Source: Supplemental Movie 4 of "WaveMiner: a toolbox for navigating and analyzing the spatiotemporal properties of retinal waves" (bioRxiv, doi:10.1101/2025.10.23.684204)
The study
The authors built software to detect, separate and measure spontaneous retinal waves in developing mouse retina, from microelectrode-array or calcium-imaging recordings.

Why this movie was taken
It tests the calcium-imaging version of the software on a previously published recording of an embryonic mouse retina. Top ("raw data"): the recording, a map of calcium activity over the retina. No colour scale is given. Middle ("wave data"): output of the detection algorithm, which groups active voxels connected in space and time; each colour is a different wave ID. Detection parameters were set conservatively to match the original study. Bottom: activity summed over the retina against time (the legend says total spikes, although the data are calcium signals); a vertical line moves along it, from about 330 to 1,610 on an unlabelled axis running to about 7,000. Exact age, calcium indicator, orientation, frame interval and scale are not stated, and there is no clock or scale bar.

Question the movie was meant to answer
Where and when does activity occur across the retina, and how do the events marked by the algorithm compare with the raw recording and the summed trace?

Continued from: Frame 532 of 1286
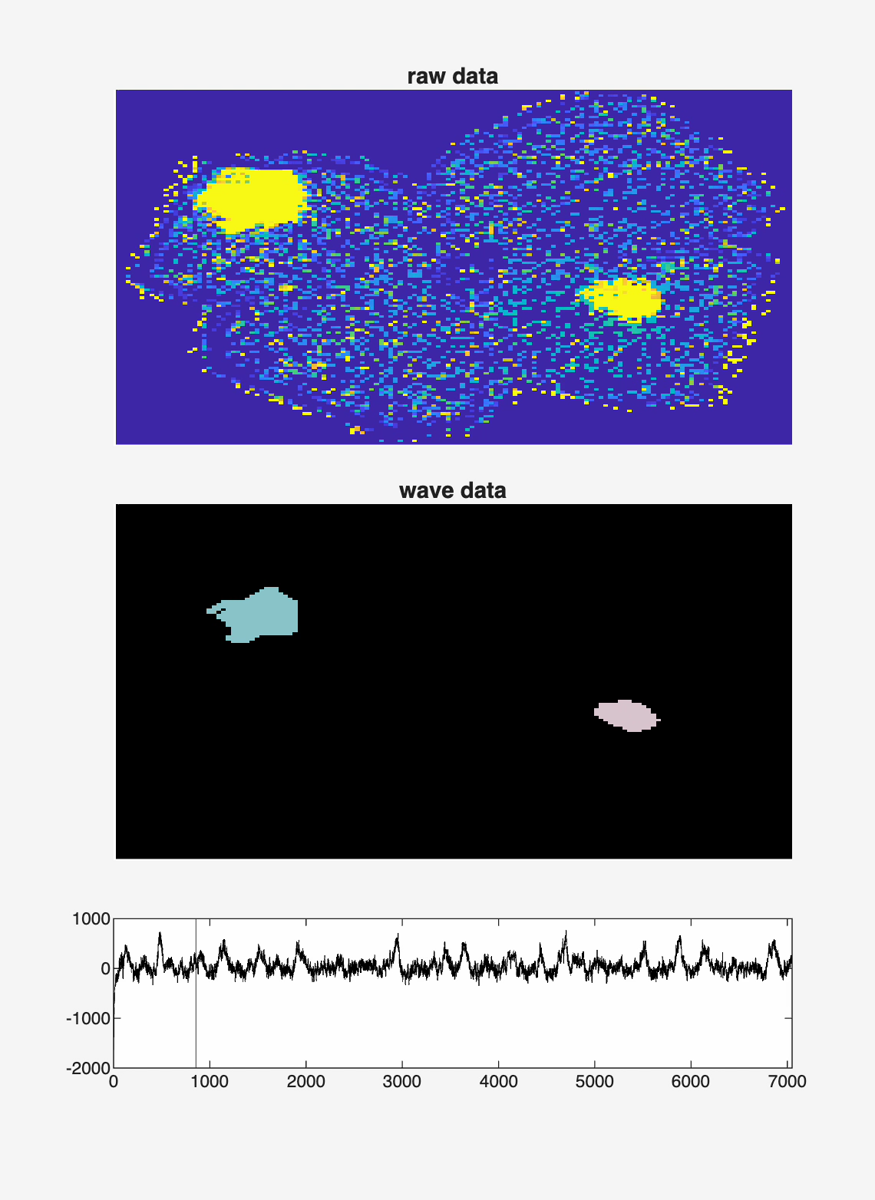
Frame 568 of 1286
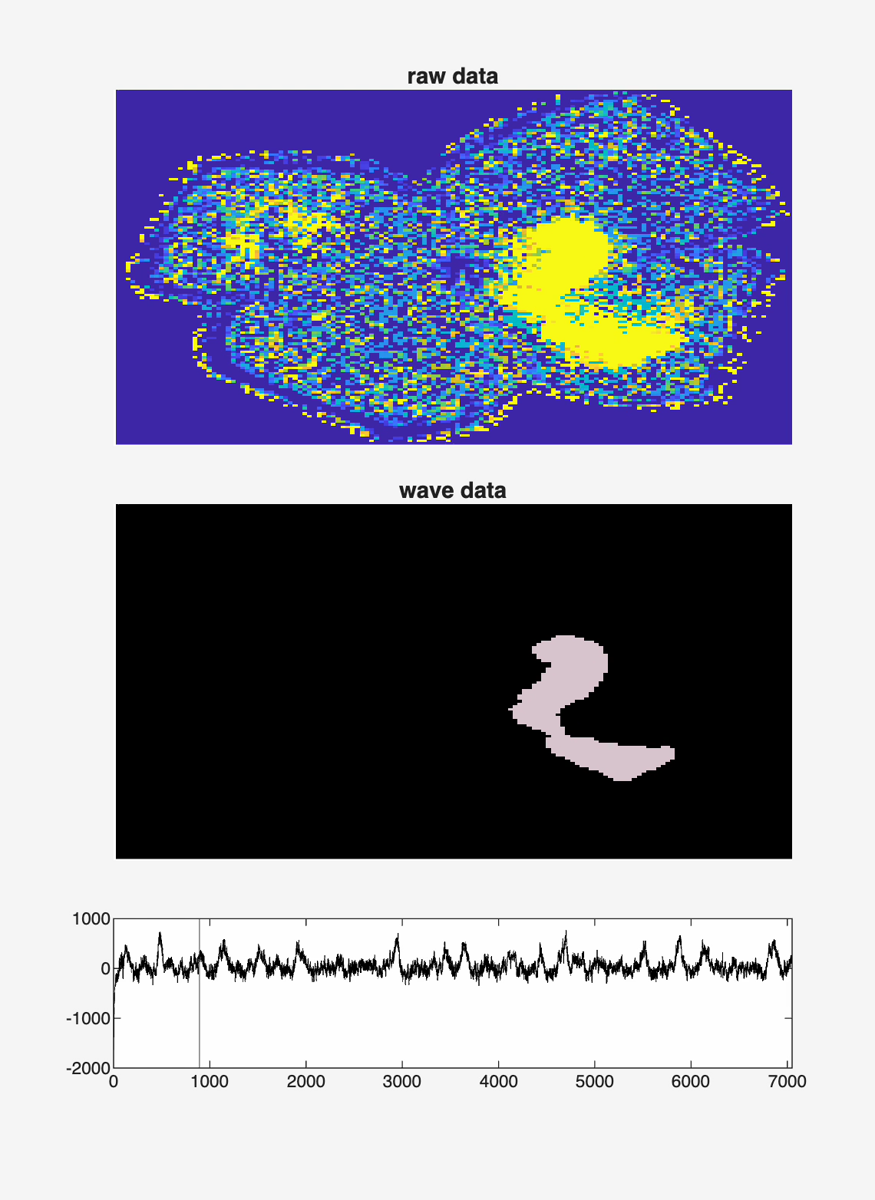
Two groups of retinal cells that became active separately have now joined into one active region. The right-notch wave kept recruiting cells toward the lower margin while those behind it recovered, bending it into a crescent. Meanwhile a small cluster lit up in central retina, separated from the crescent by quieter tissue. It probably started independently, though a weak link below detection is possible. The cluster grew, then sent activity toward the crescent's central arm until the two met. The tissue between them was evidently still excitable.

The algorithm gave the cluster the crescent's ID before contact, because it links regions that join later. One ID can therefore contain more than one initiation.

The upper left wave failed: its outer cells recovered first, leaving a shrinking marked remnant on its central side that has now vanished. Patchy raw signal lingers there, consistent with slow calcium clearance. It may have met refractory or poorly coupled cells.

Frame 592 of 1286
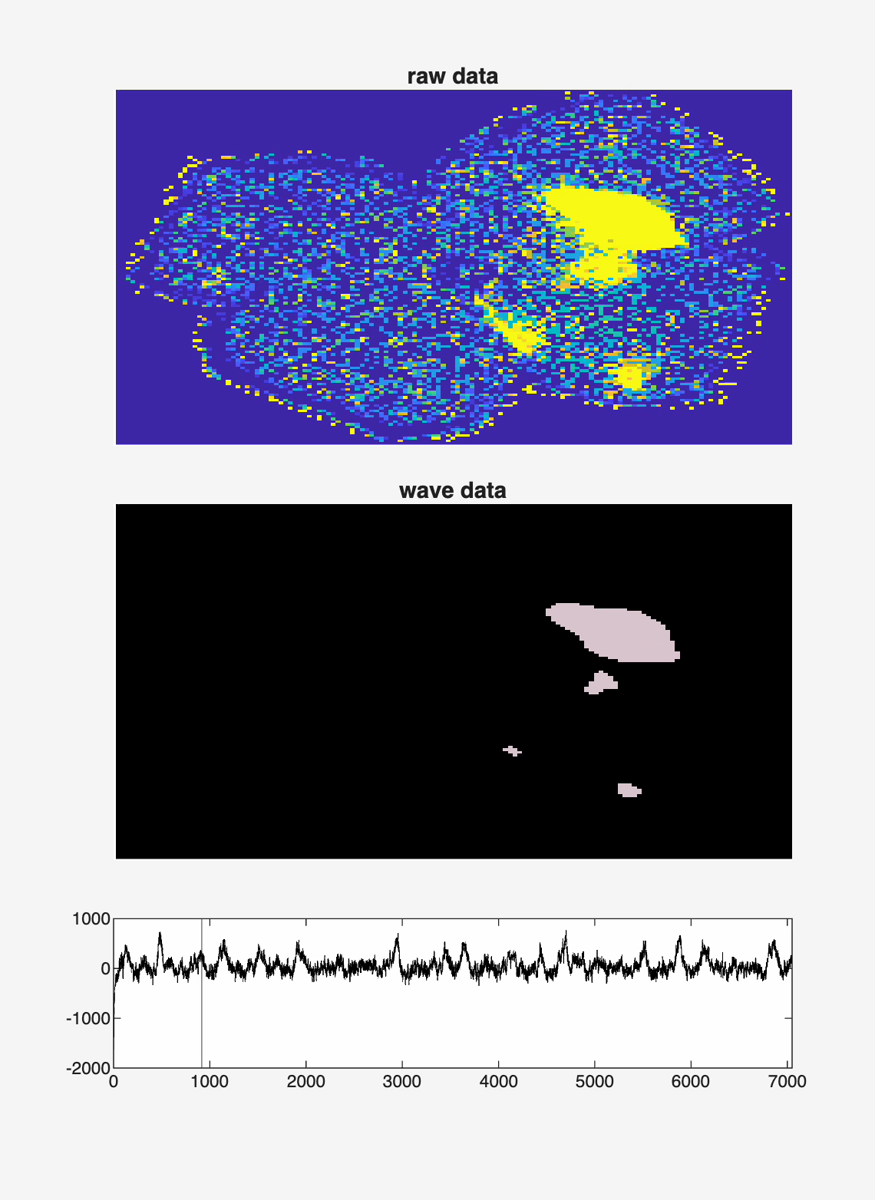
The merged activity has come apart, leaving one part that still recruits new cells. Cells in the bridge where the two groups met lost calcium soon after contact, and the crescent broke into a remnant near the lower notch and another near the lower margin. Both shrank with little further travel, probably because excitation ran into the margin or into recently active cells.

The central group instead moved into the upper right lobe. It first swelled, then its middle narrowed as cells there recovered, and it became a broad front whose ends reach toward the central retina and the right notch, with a fading patch behind. The cells ahead had been quiet recently, so rested tissue probably favoured this direction.

All four marked pieces keep one ID because of their shared history, although only the front is clearly propagating. Raw signal outlasts the marked areas in the remnants, consistent with slow calcium clearance and conservative thresholds. The merged wave recruited enough tissue to lift the summed trace to a distinct peak near 900, about 270 on its axis and less than half the height of the earlier peak, and the trace is now just past it. The retina-wide speckle rose and fell again without affecting the front.

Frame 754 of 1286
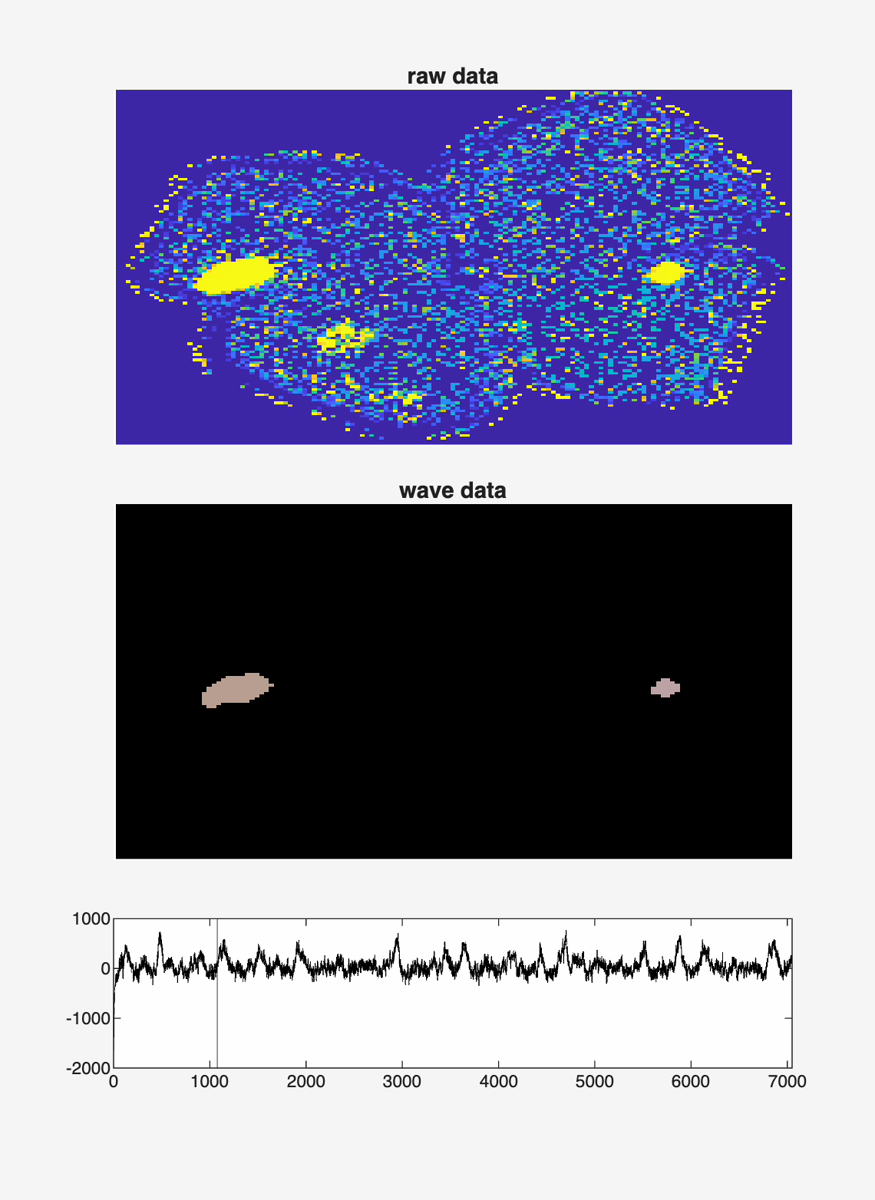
The retina has completed one wave, passed through a quiet interval and begun initiating again at separate sites. The upper right front kept recruiting cells toward the rim, leaving a fading central tail, then ended near the edge, probably for want of excitable cells ahead. The other remnants faded first, so rimward cells were the last to sustain that wave. With no wave marked, the speckle dropped and rose again.

A small group then fired in the lower left lobe near the notch, was briefly marked and faded, as did an unmarked cluster near the lower margin, probably because too few neighbours were recruited. A larger group is now active across the notch, in the upper left lobe, with its own ID. Another has fired in the right lobes, bordering territory the last front crossed, so cells there were spared or have already recovered. A patchy cluster in the lower left lobe remains unmarked. The summed trace is still low, just ahead of a peak near 1,150.

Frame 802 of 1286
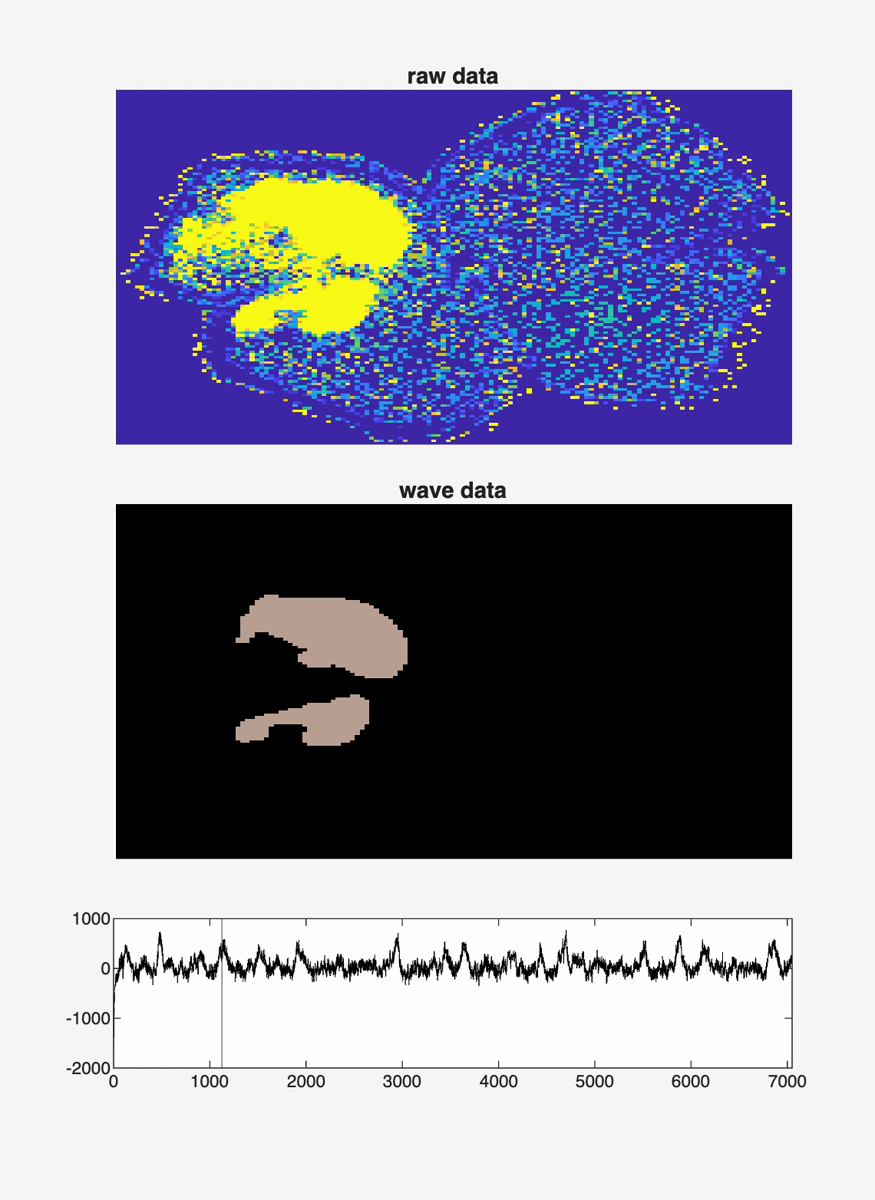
The retina is producing a second large wave across both left lobes, largely re-exciting territory the first one crossed, so most of those cells have regained excitability. The upper left group first recruited cells along the notch, then toward the rim and central retina, engulfing a small unmarked cluster that had lit up ahead of it. Activity entered the lower left lobe at the notch's central end, then spread back along the notch toward the periphery, as if using intact tissue to go round a cut.

Cells in the outer starting zone and then the bridge between lobes lost calcium, splitting the wave into two bands under one ID. The upper band still advances centrally and the lower one deeper into its lobe. Patchy signal behind the upper band, mostly unmarked, fits slow calcium clearance.

The right-lobe group and lower left cluster faded without spreading, probably from failed recruitment. The summed trace is now near its 1,150 peak, driven mainly by this wave.

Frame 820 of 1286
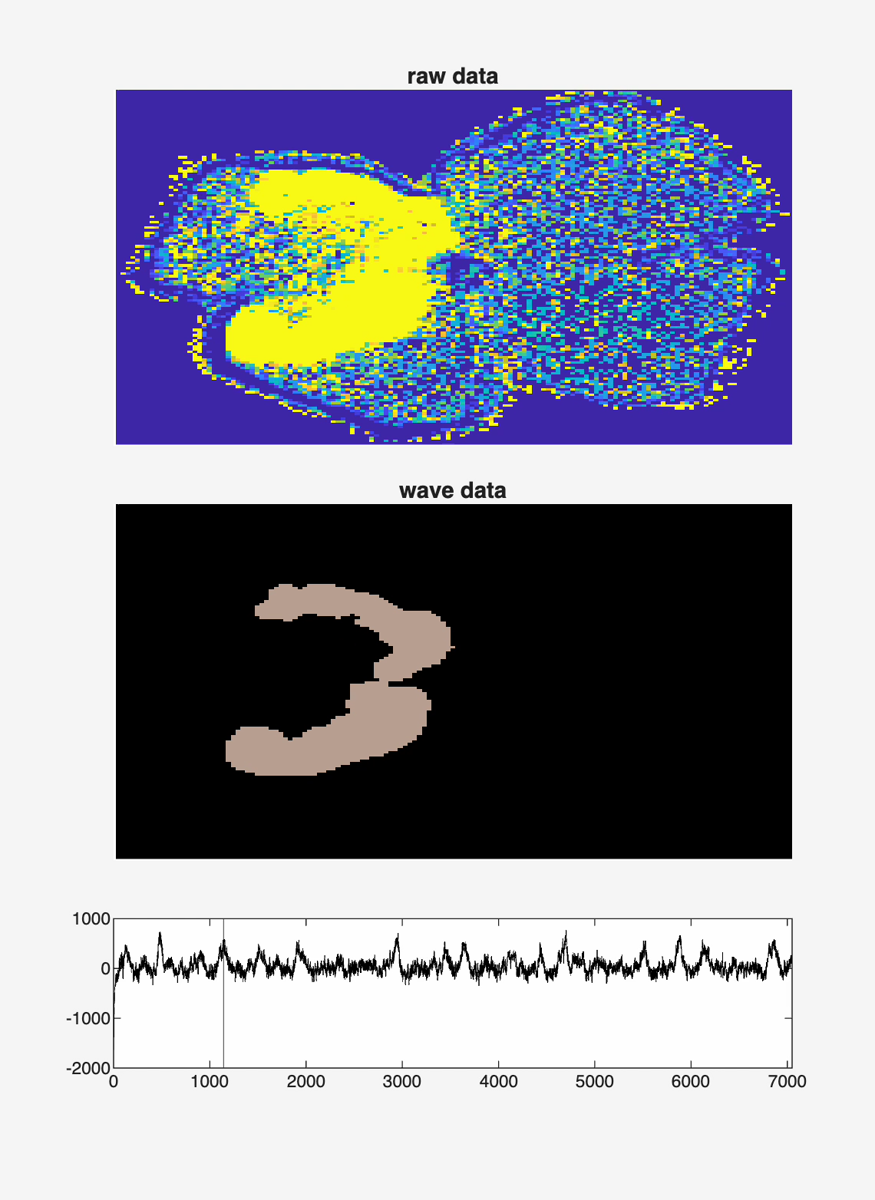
The two bands of the second large wave have rejoined centrally and become one curved front bent around the inner end of the left notch. Cells recruited between their central ends closed the gap, and the arc then moved farther into central retina, so the split behind it did not stop either arm. Cells on its concave, notch-facing side are recovering as those on its outer side switch on. The upper arm narrows toward a strip near the rim.

In the lower lobe, two prongs of the front closed around a small low-signal pocket, whose cells were probably slower or weaker to fire.

The junction is now pinching to a thread, beside a low-signal patch just ahead in central retina. That patch might be the optic nerve head, which lacks ganglion cell bodies, but recently active tissue could also hold the front back.

The upper end has reached the notch with the upper right lobe, where the first wave died. The summed trace remains around its 1,150 peak as recruitment and recovery roughly balance.

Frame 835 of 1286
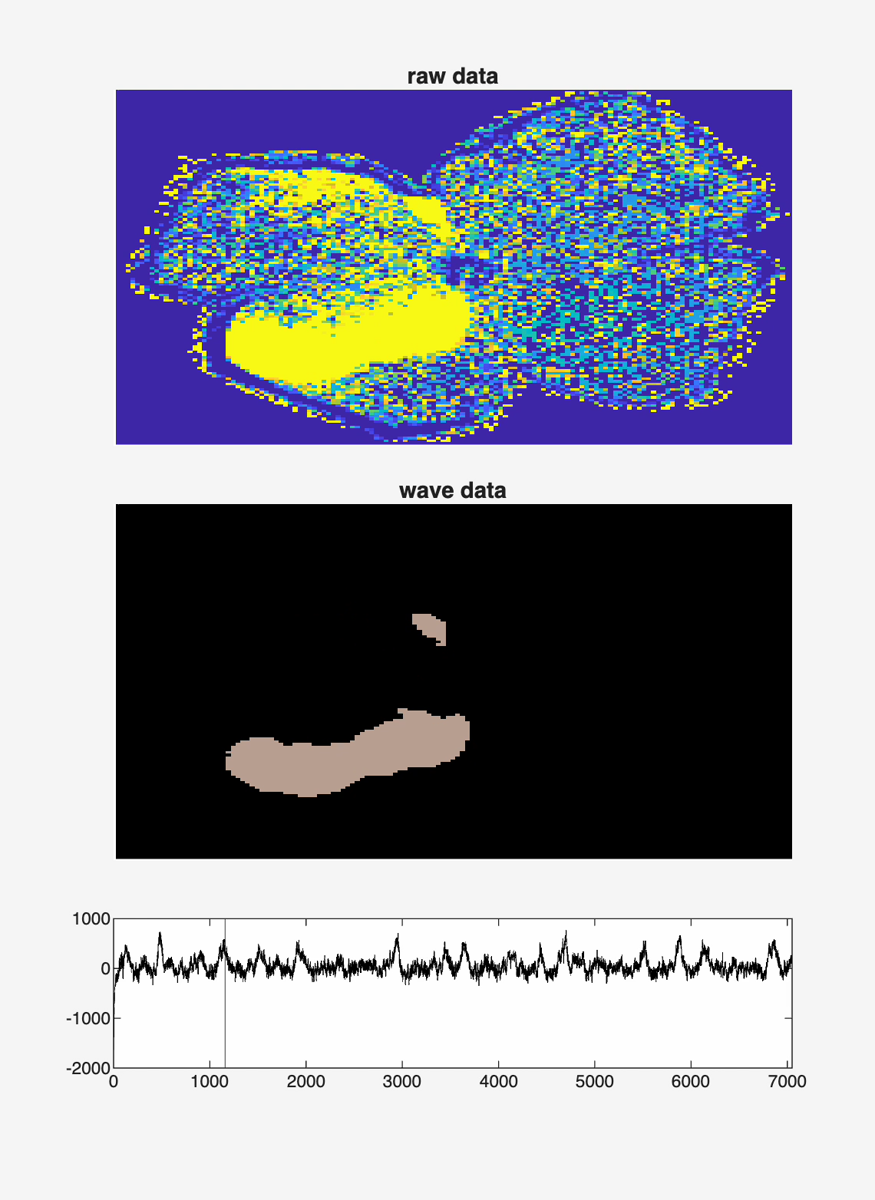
The second large wave is repeating the first one's fate: its upper arm is dying while its lower arm keeps recruiting. The thread joining the arms broke first as cells there recovered. Across the upper left lobe, cells then lost calcium from the notch-facing side, thinning the arm to a strip near the rim that broke up. Only a small remnant is still marked, beside the notch with the upper right lobe. Both large waves have now failed here, which strengthens the case for a barrier at this cut, although refractory cells beyond it remain possible.

The lower arm stays broad because recruitment toward the lower margin and central retina roughly matches recovery behind it. Its central end has moved past the low-signal patch, which stayed dark as activity passed alongside. That fits the optic nerve head better than a brief refractory zone, but does not prove it.

Patchy, unmarked signal outlasts the upper arm, probably from slow calcium clearance. The summed trace is just leaving its peak.

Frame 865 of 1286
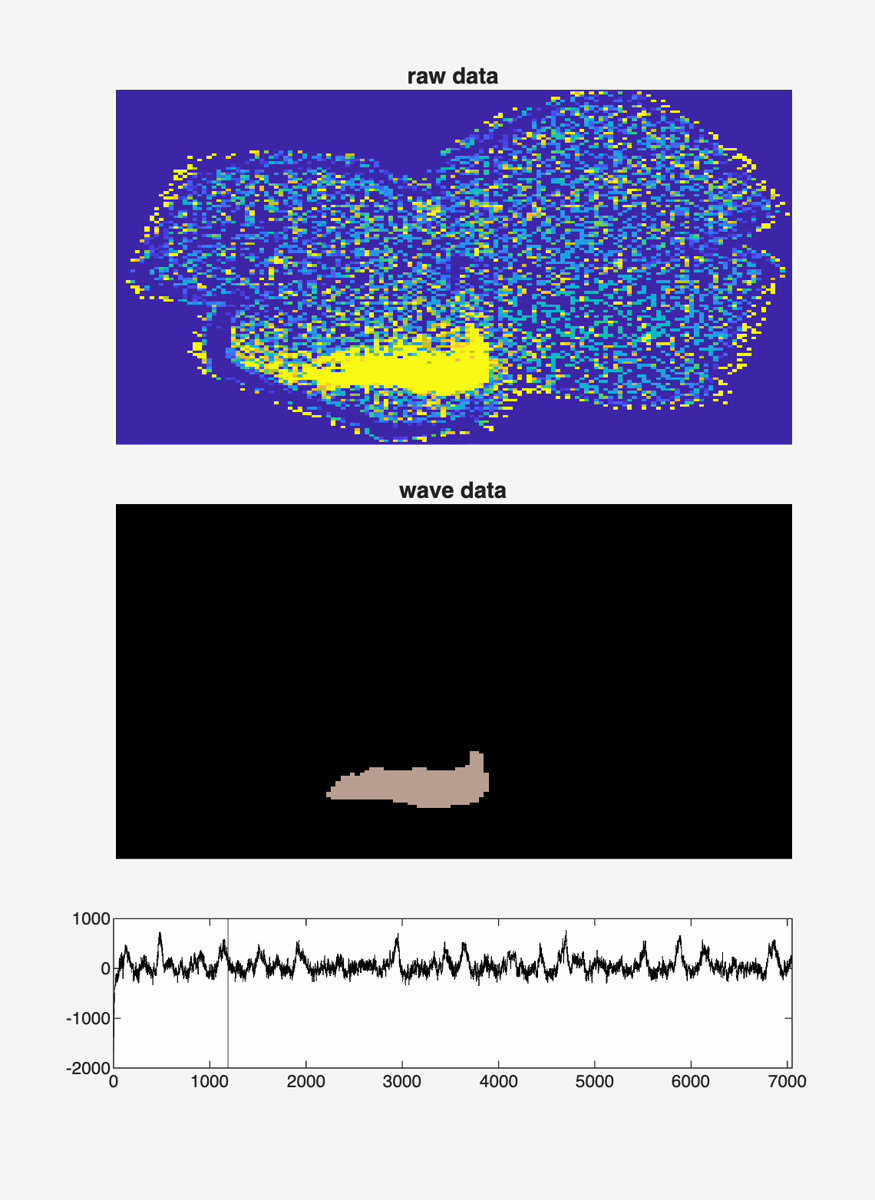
The second large wave now survives only in the lower left lobe, where recovery outpaces recruitment and the summed trace is falling from its peak. The remnant beside the upper notch shrank away without crossing into the upper right lobe. In the surviving arm, peripheral cells lose calcium first, leaving patchy unmarked signal, while the more central part advances toward the lower margin as cells on its trailing side recover.

The end facing the right lobes crept forward, then stalled, leaving a short spur toward central retina. The first large wave did not visibly enter these lobes either, so weak coupling or low excitability here is plausible. The lower notch may contribute, but lingering refractoriness from other activity cannot be excluded.

The low-signal central patch stays dimmer than the tissue around it throughout, whether the retina-wide speckle rises or dips; only its contrast changes. No front has entered it. That favours a fixed tissue feature over refractoriness, and the optic nerve head remains a good candidate, though an imaging effect around such a feature could add to its darkness.

